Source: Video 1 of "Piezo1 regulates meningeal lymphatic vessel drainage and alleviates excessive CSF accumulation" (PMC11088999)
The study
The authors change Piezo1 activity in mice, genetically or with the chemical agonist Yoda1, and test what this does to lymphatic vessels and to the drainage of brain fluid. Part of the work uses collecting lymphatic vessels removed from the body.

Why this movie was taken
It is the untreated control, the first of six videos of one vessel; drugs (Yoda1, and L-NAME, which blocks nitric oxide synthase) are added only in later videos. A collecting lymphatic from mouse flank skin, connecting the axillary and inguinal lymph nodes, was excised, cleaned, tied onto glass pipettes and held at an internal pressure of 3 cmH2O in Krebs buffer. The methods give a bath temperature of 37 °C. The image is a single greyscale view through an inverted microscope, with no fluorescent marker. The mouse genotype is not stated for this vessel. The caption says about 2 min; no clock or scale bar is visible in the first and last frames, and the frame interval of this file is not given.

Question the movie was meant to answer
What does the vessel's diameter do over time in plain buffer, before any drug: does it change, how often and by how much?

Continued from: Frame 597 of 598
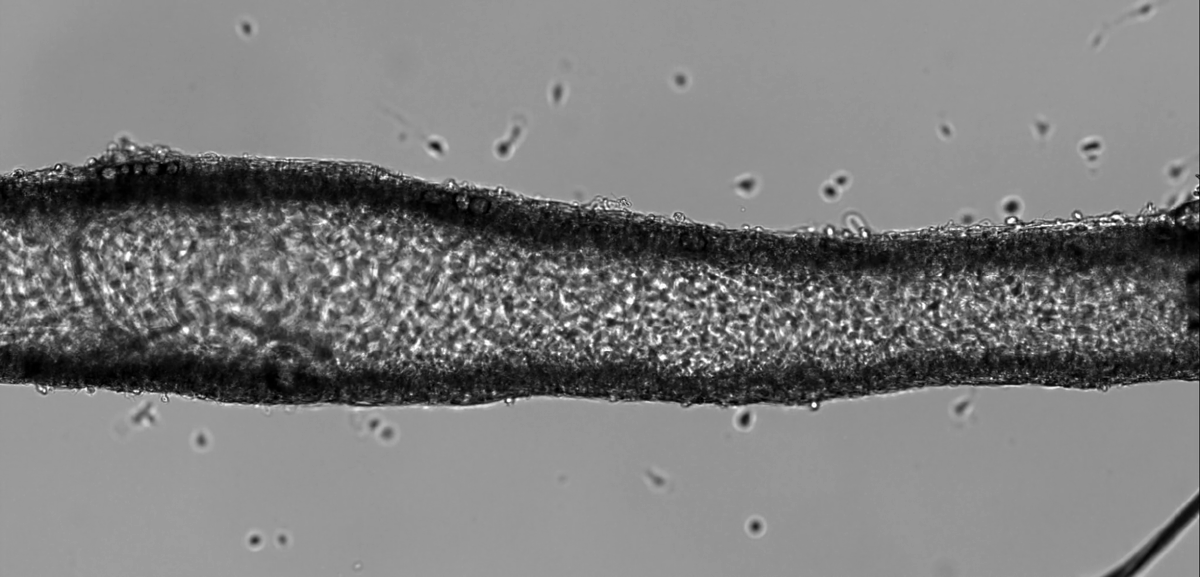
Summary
This collecting lymphatic paces itself. In such vessels generally, muscle cells fire spontaneous action potentials, calcium entry drives a squeeze, and internal pressure re-expands the relaxing wall.

The movie began with the narrow part just starting to relax and the wide segment's flank finishing a squeeze. By frame 9 the flank was wide and the narrow end was already tightening; by frame 13 the squeeze had reached the flank. The flank then beat without a missed cycle to frame 597: 45 beats, averaging 13 frames or 2.6 s (times assume the file spans 2 min).

Intervals rose and fell smoothly: about 14.5 frames at the start, 11.5 around frames 110–165 (22–33 s), 14–14.6 from about frame 215 to 430 (43–86 s), then 11–11.5 around frames 495–560 (99–112 s), slowing again at the end. The tightened width stayed within about 2% throughout, so tone held steady. The narrow part led the flank in every beat. Valve opening could not be read.

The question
Yes, the diameter changes rhythmically before any drug. The flank beats about 23 times per minute on average, ranging from about 20 to 27. Its outer diameter swings by roughly 9–11% in most beats, and up to nearly 13% in the slowest ones, proportionally more in the lumen. The narrow end swings by about 10%, the wall beside the probable valve by only 2–4%. Tightened frames 1, 109 and 419 against wide frames 9 and 597 show the amplitude.

The movie answers clearly that the vessel beats, without pause, and by what fraction of its width. It answers rate and absolute size partly: rate depends on the stated duration, no scale bar gives micrometres, and the apparent lumen edge depends on how the thick wall bends light.

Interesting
1. The beat interval drifts up and down over tens of seconds, and the squeeze follows: longer intervals come with deeper beats on the flank. Slower pacing may leave more time for relaxation, refilling and calcium reloading, or both may follow a slow change in muscle excitability. I am sure of the drift if frames are evenly spaced, but unsure of its cause. A similar, differently timed drift appears in the later recording with nitric oxide synthase blocked (Supplementary Video 4), so nitric oxide is probably not required. Time-stamped longer recordings with calcium imaging would test the rest.

2. The narrow part leads the flank by about 0.6–0.9 s, in both widening and tightening, and the lag grows smoothly along the vessel. A pacemaker may lie near or beyond that end, or the wide segment's muscle may respond more slowly. Contraction waves in other mouse collecting lymphatics run at 8–10 mm/s (PMC7600536), which would cross this view in well under a tenth of a second if the vessel is about 0.1 mm wide, so conduction alone is unlikely. The order is well supported; the explanation is not. High-speed calcium imaging and local stimulation from each end would separate them.

3. The flank turns quickly from widening to tightening, with little diastolic rest and a shallow squeeze. Slow, nearly sine-like beats are described for inguinal–axillary lymphatics (PMC7600536), so this may be normal for the vessel; fast pacing could also leave little time for filling, or only part of the muscle may be recruited. I am fairly confident of the waveform at this frame rate, but the mechanism is a guess. Pressure steps, combined calcium and diameter recording, and calcium-free buffer to find the fully relaxed diameter would help.

